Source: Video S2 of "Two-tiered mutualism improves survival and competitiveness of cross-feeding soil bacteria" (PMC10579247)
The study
The authors isolated Delftia sp. DT-2 and Bacillus sp. BP-3 from arsenic-contaminated soil in Hunan, China, where their colonies were found in physical contact, and test how the two strains affect each other's growth, alone and together.

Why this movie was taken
It is part of the basic description of growth on agar. The two strains were streaked on the same ST10-1 agar plate along lines that cross at right angles. Labels in the frames mark DT-2 on the vertical line and BP-3 on the horizontal line. One whole round plate is seen from above against black. No fluorescent marker is described; the meaning of the blue-green colour is not stated. Solid cultures were kept in ambient air at 30 °C. Frame interval, total duration and scale are not given, and no clock is visible in the two frames seen.

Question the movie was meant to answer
How does each strain grow along its own line, and does growth differ with distance from the other strain?

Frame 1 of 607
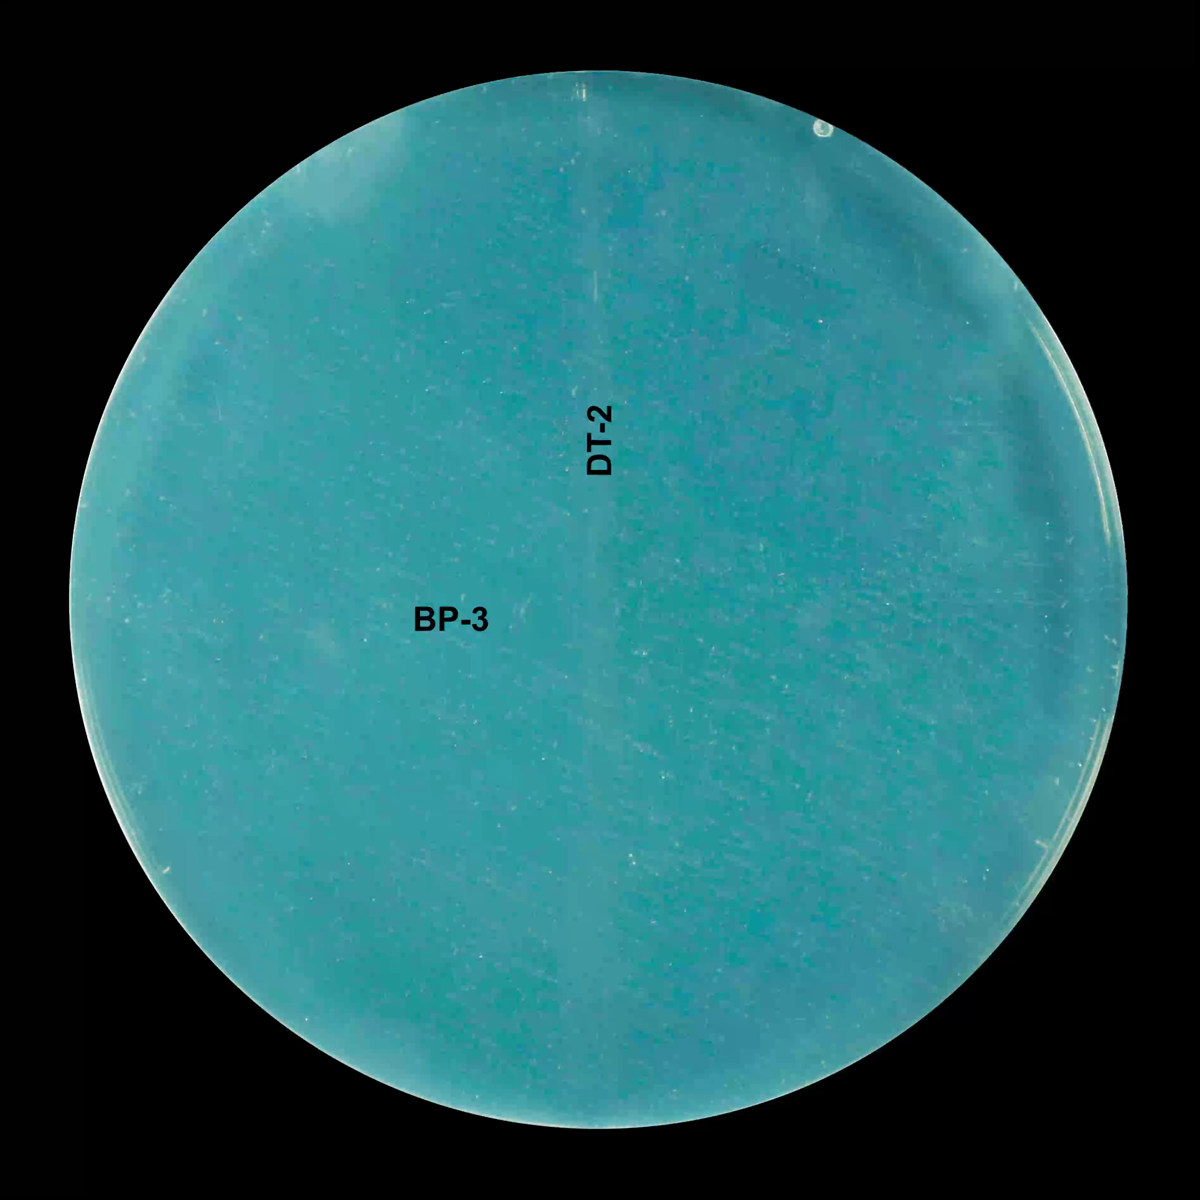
The system is two soil bacteria sharing one sheet of agar: Delftia sp. DT-2, from a Gram-negative, aerobic genus, and Bacillus sp. BP-3, from a Gram-positive, spore-forming one. Each streak holds cells that must adjust to the medium, take up nutrients and divide until they pile into a mass dense enough to scatter light. As they grow, cells deplete the nutrients around them and release metabolites, enzymes and sometimes antibiotics, which spread through agar by diffusion and so act most strongly nearby. Crossing the streaks turns this into a distance test: cells at the intersection touch the other strain, while cells toward the rim are effectively almost alone. Help, inhibition or competition should therefore appear as growth that changes along a strain's own line.

For now, neither strain has built a visible population. The BP-3 line shows no continuous growth, and the DT-2 line carries only a faint pale band with a few short streaks, probably the inoculum film or marks left by streaking. The cells are presumably in lag phase or early division, too sparse to see; any BP-3 spores would first have to germinate. The crossing looks no different from the arms, so no interaction is visible yet.

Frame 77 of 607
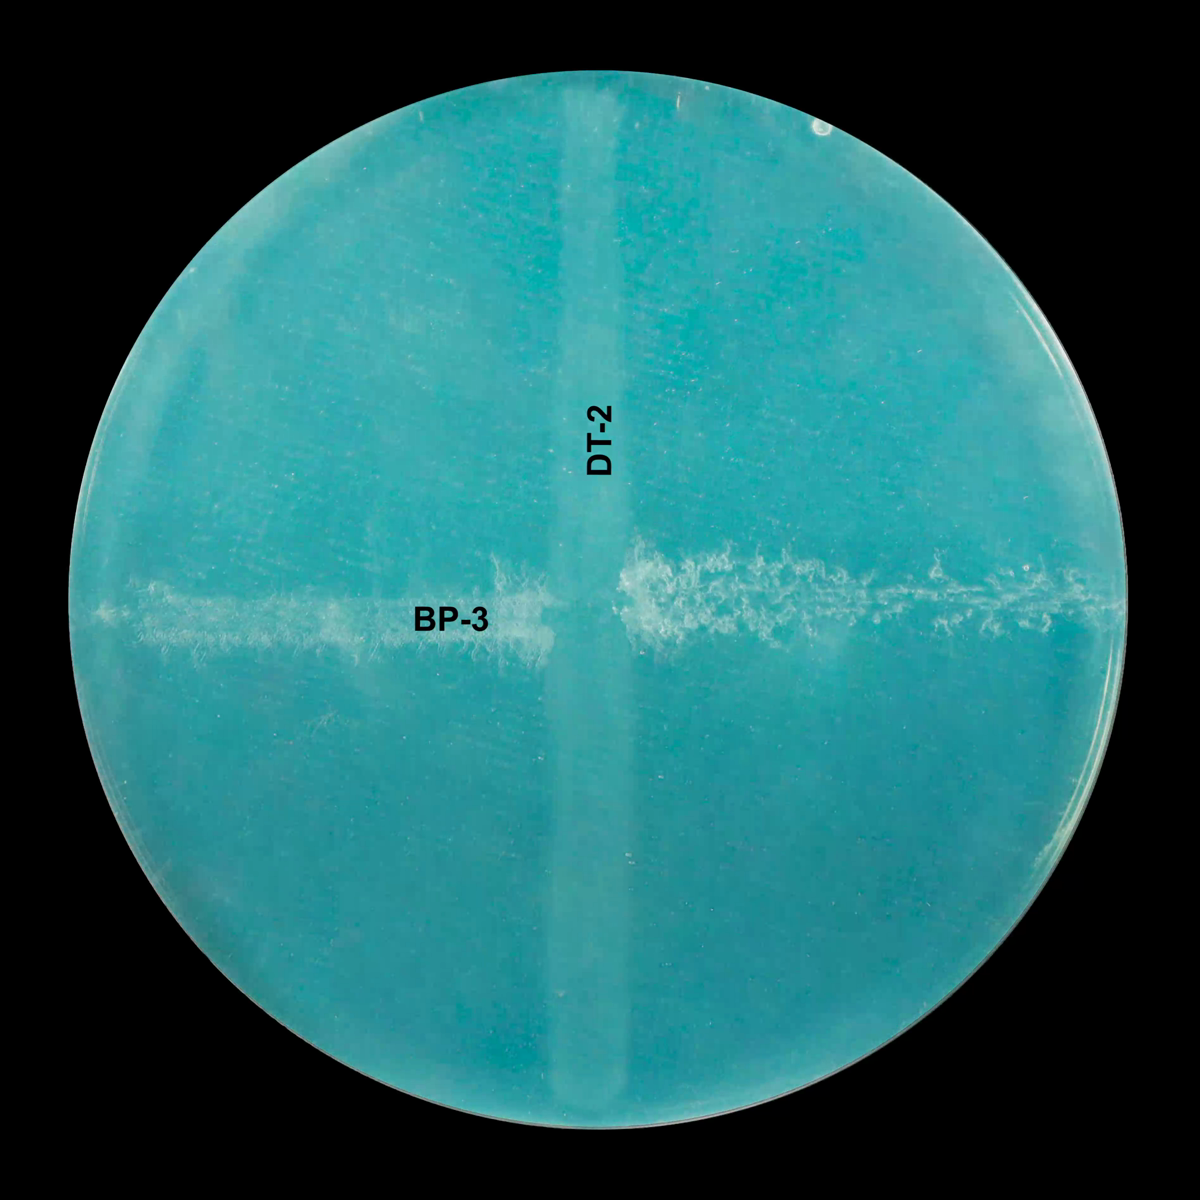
Both strains have left the sparse stage and built visible populations, with different architectures. DT-2 thickens along its whole line into a smooth, even band, as expected when cells separate after division and pack closely. BP-3 appears first as scattered specks on one arm while the other arm still looks bare, then as curled, branching-looking tufts on both. In other bacilli such forms arise when daughter cells stay joined in chains that bundle, loop and spread as filaments [PMC4403855, PMC3855686]; that is probably true here. The movie dissolves from one still photograph to the next, so it shows what grew between photographs but not how fast.

BP-3 now varies with distance from DT-2: its tufts are densest and widest just beside the band on both arms, and on the arm that appeared first they thin to sparse strands toward the rim. Yet they are not visible inside the band, where DT-2 probably occupies the surface and takes nutrients first. A diffusing DT-2 product or DT-2's detoxifying of the medium could favour BP-3 nearby, but uneven inoculum could contribute, since the two arms differ. DT-2 shows no clear change in width near BP-3.

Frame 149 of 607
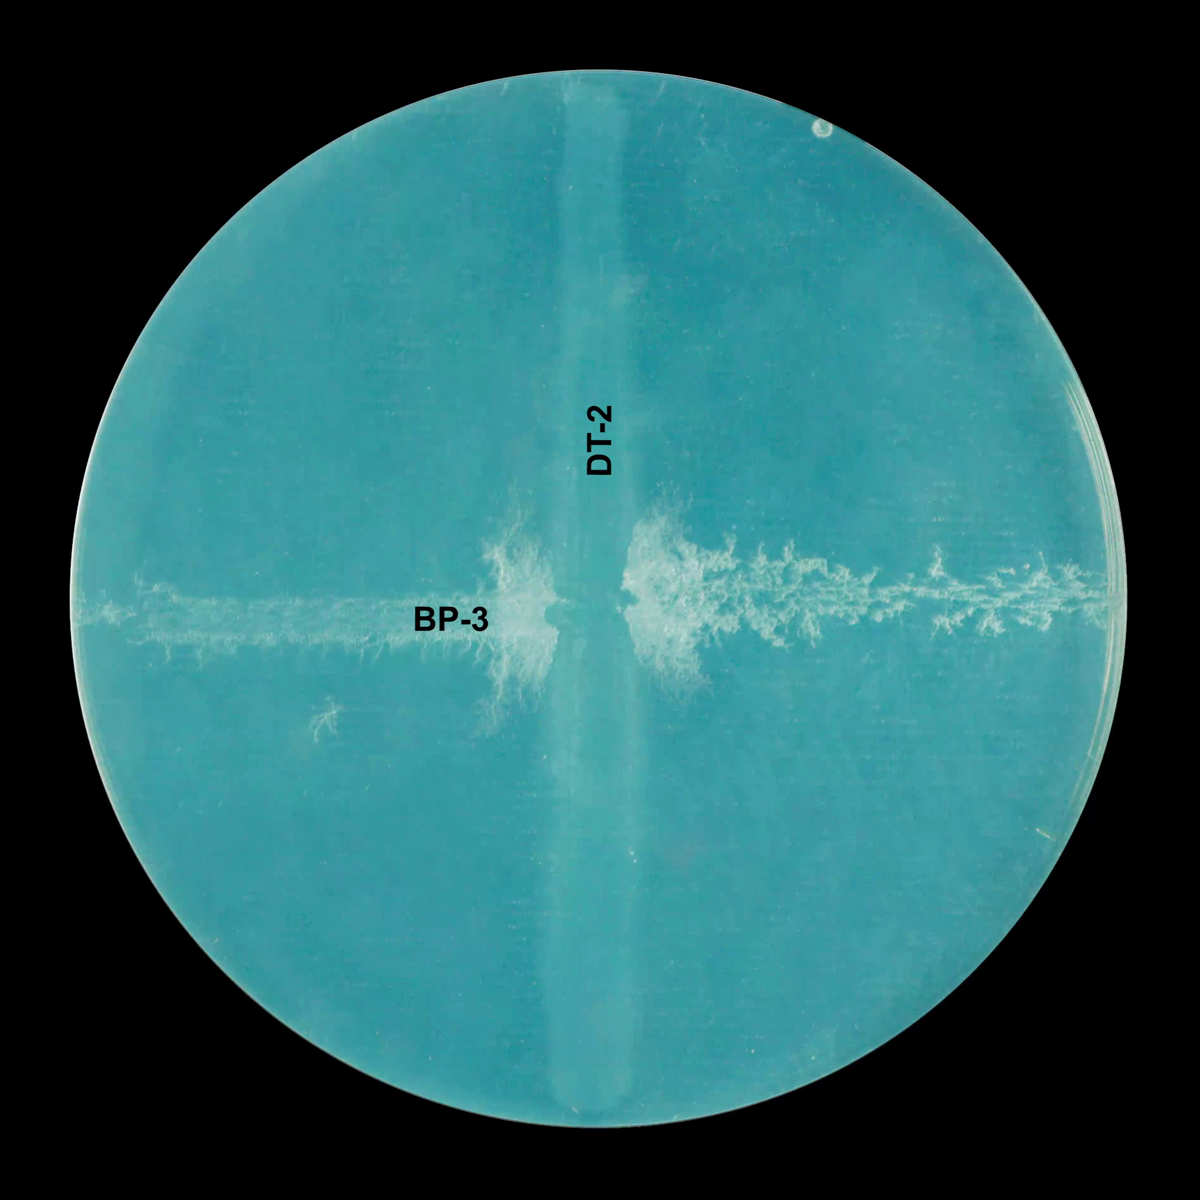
BP-3 now has two growth states along one line: cells beside DT-2 keep expanding, while those farther away have nearly stopped. On both arms the tufts next to the DT-2 band fan out as dense, finely radiating fringes over bare agar, extending along the band's flanks and still advancing at the end, whereas the distal strands keep almost the same outline.

This weakens the uneven-inoculum explanation, because the two arms differ in texture and density yet respond alike. Crowding within BP-3 is also an unlikely sole cause of the distal arrest: an isolated tuft off the line, probably stray BP-3, has open agar around it but stays small. A short-range effect of DT-2 fits better, probably a released nutrient or growth factor, or removal of an inhibitor; the frames cannot separate these.

BP-3 still does not visibly enter the band. DT-2 widens slightly, with denser margins in places, so nearby BP-3 causes no obvious inhibition.

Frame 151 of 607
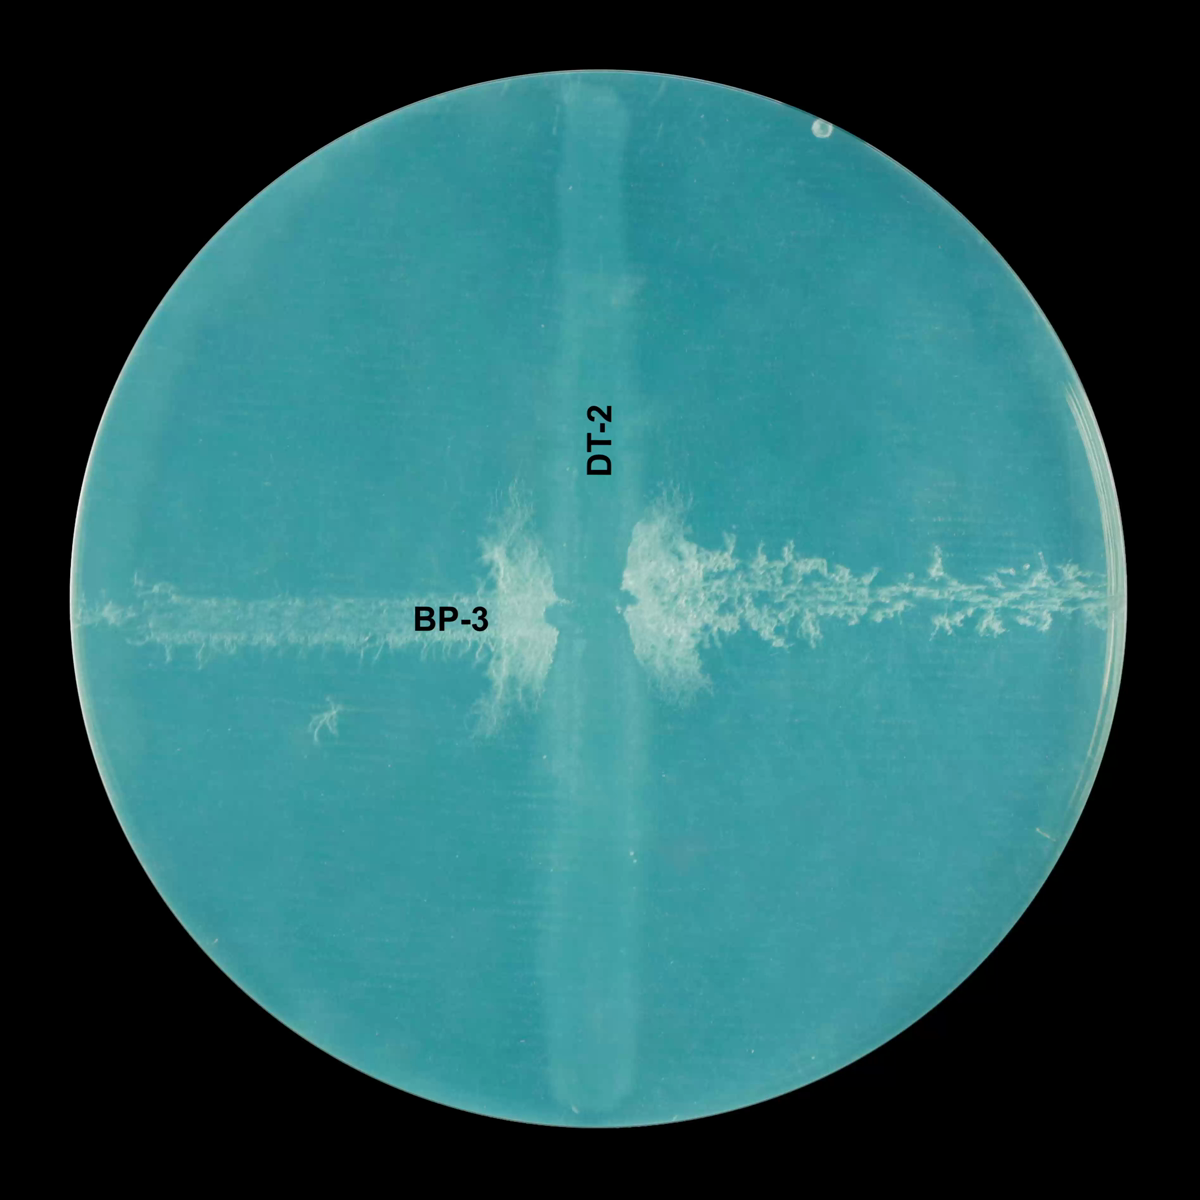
BP-3's two growth states persist, and these two frames add no growth that can be trusted. The fringe tips flanking DT-2 look slightly clearer on both arms, but the movie is dissolving between two photographs here, so that clearing shows the next photograph fading in and not a growth rate. The distal strands and the isolated tuft keep the same outline. Slow extension at the colony edge, where cells probably still have fresh agar ahead of them and remain within reach of whatever DT-2 changes in the medium, stays the likely reading, but nothing here tests the mechanism.

DT-2 shows no measurable widening, and BP-3 has not advanced into its band. The shift in tone spans the whole plate, so it reflects imaging and not growth or a chemical change in the agar.

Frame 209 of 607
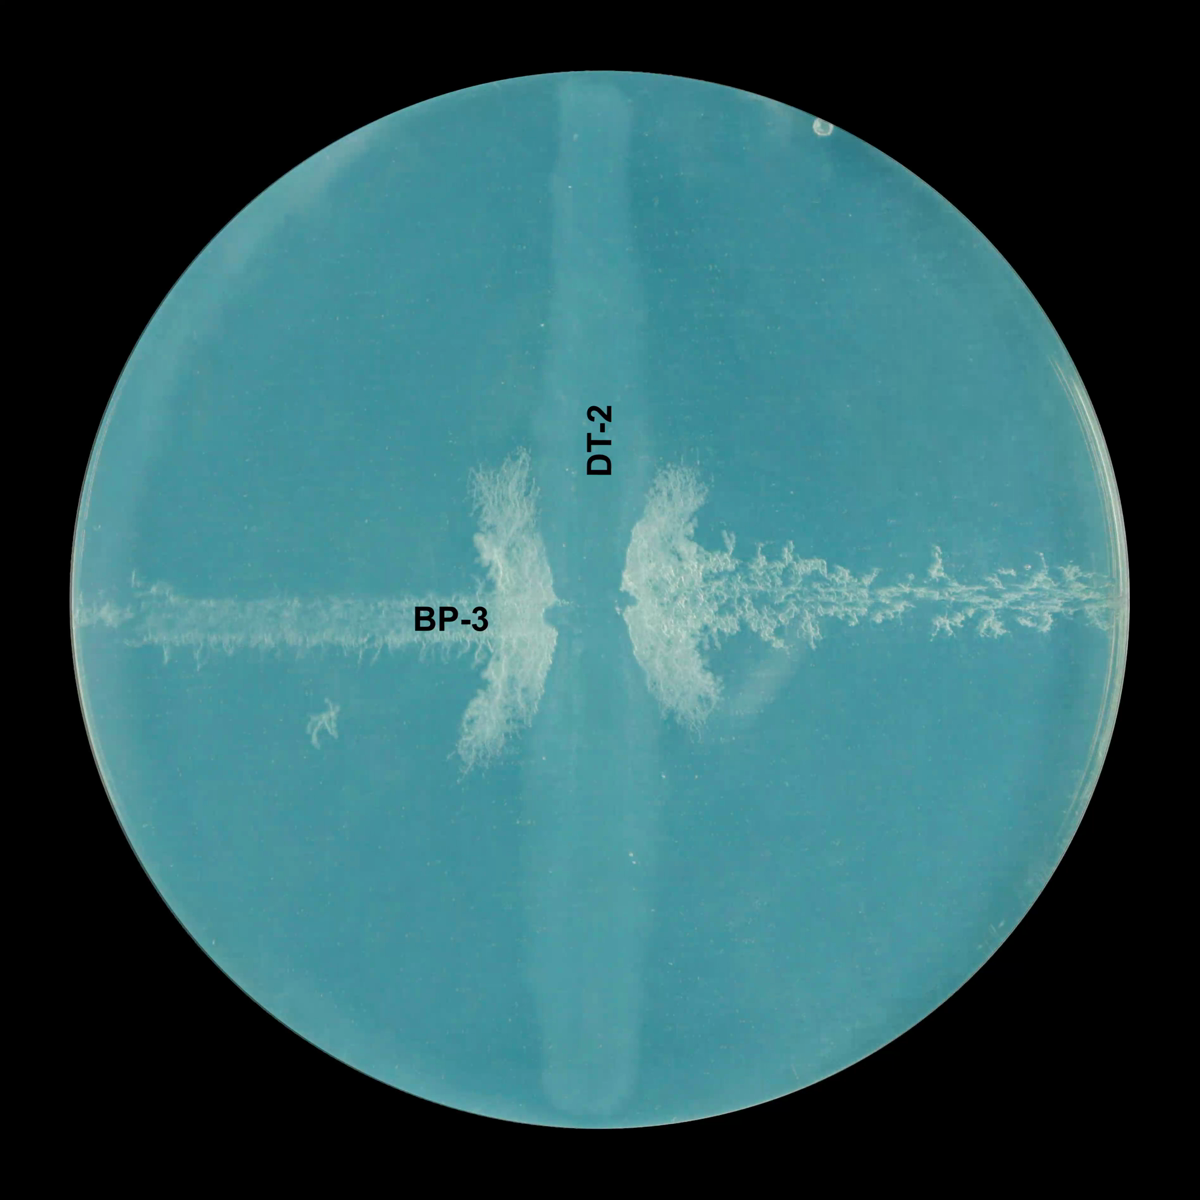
BP-3's growth is now confined to the strip of agar flanking DT-2. On both arms the fringes lengthen in both directions along the band, forming curved wings, while they hardly broaden toward the rim. Bare agar lies that way too, so fresh surface alone does not explain where BP-3 grows. The pattern supports a DT-2 influence arising along its line, not only at the crossing.

This zone does not visibly spread to the distal strands, which keep their outlines. A released factor may be consumed or degraded before reaching them, or distal cells may have become too starved or dormant (perhaps sporulating) to respond; removal of an inhibitor remains possible.

DT-2 also spreads clearly, and unevenly along its line. Just beyond the wing tips its band widens by about a third on one side of the crossing and nearly half on the other, but only by roughly a fifth nearer the rim. A benefit from nearby BP-3 could cause this, as could a heavier original streak or wetter agar there. Between the inner BP-3 margins, which stay fixed, DT-2 shows no clear spread; probably each population blocks the other's surface or depletes nutrients at the border. The wings bend slightly outward, perhaps because DT-2's margin is advancing too.

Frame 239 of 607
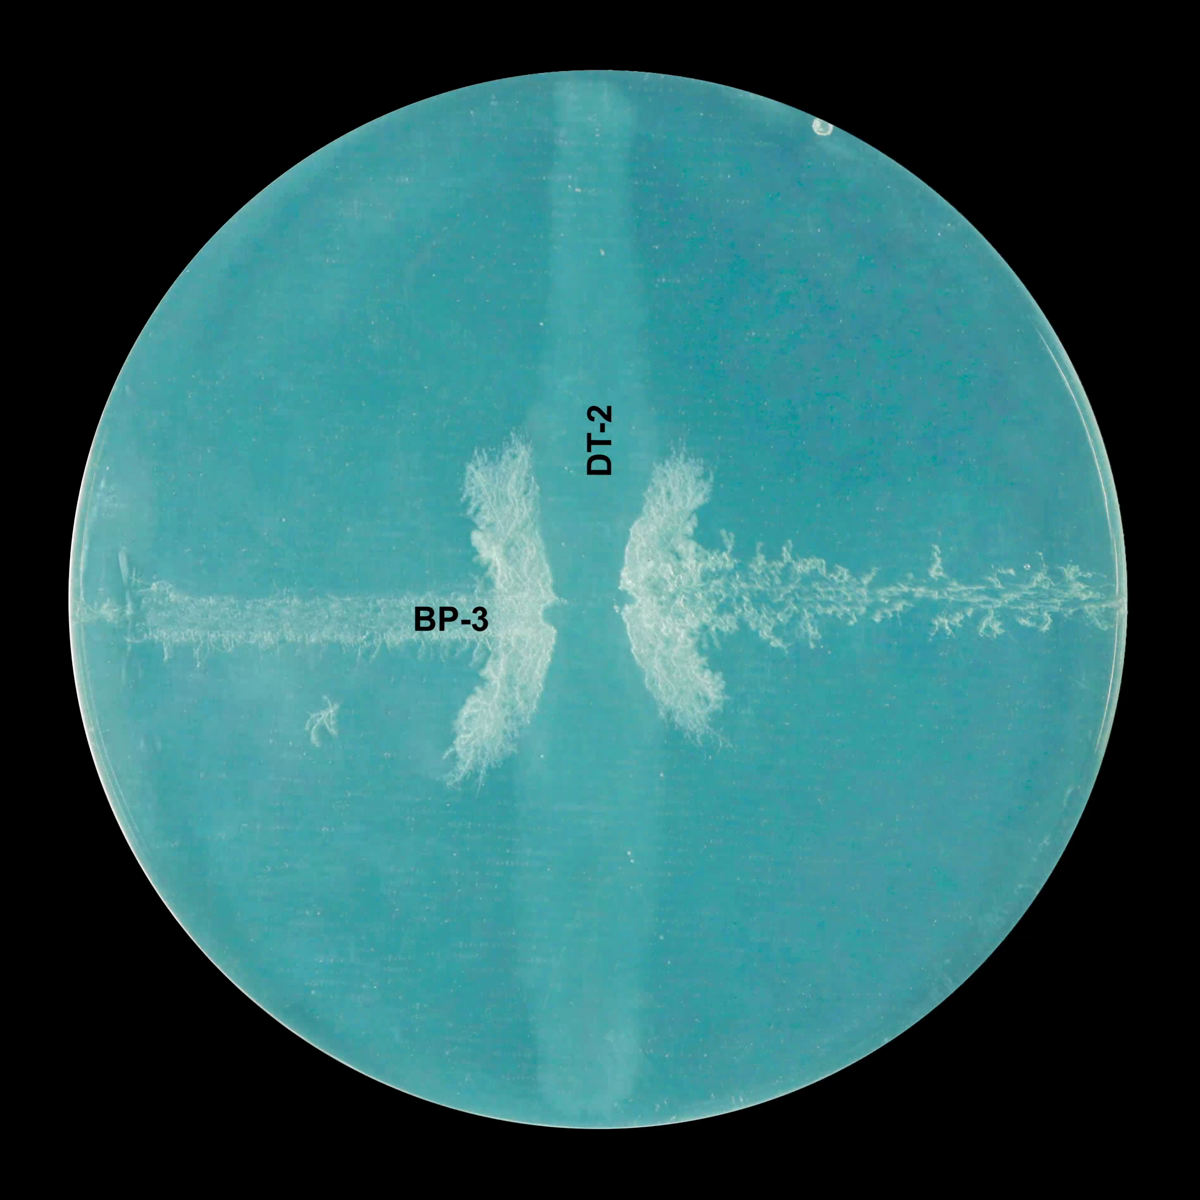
BP-3 now grows mainly at the ends of its wings. On both arms the tips lengthen slowly along DT-2's flanks, while the older wing behind them holds almost the same width and inner margin. Cells there have probably used up local nutrients or whatever DT-2 supplies, whereas tip cells reach agar beside DT-2 that BP-3 has not yet exploited. The wings stay narrow as they lengthen, so the favourable zone probably keeps a limited width, as expected if a diffusing factor is consumed or degraded, although local removal of an inhibitor would look similar. The distal strands and isolated tuft still do not resume growth.

DT-2 creeps outward just beyond the wing tips, and on one side of the crossing its band flares clearly toward BP-3. My earlier reading of no width change near BP-3 now needs qualifying: BP-3 might promote DT-2's spread there, but DT-2 pushed aside by the wings or an uneven original streak could explain it too.

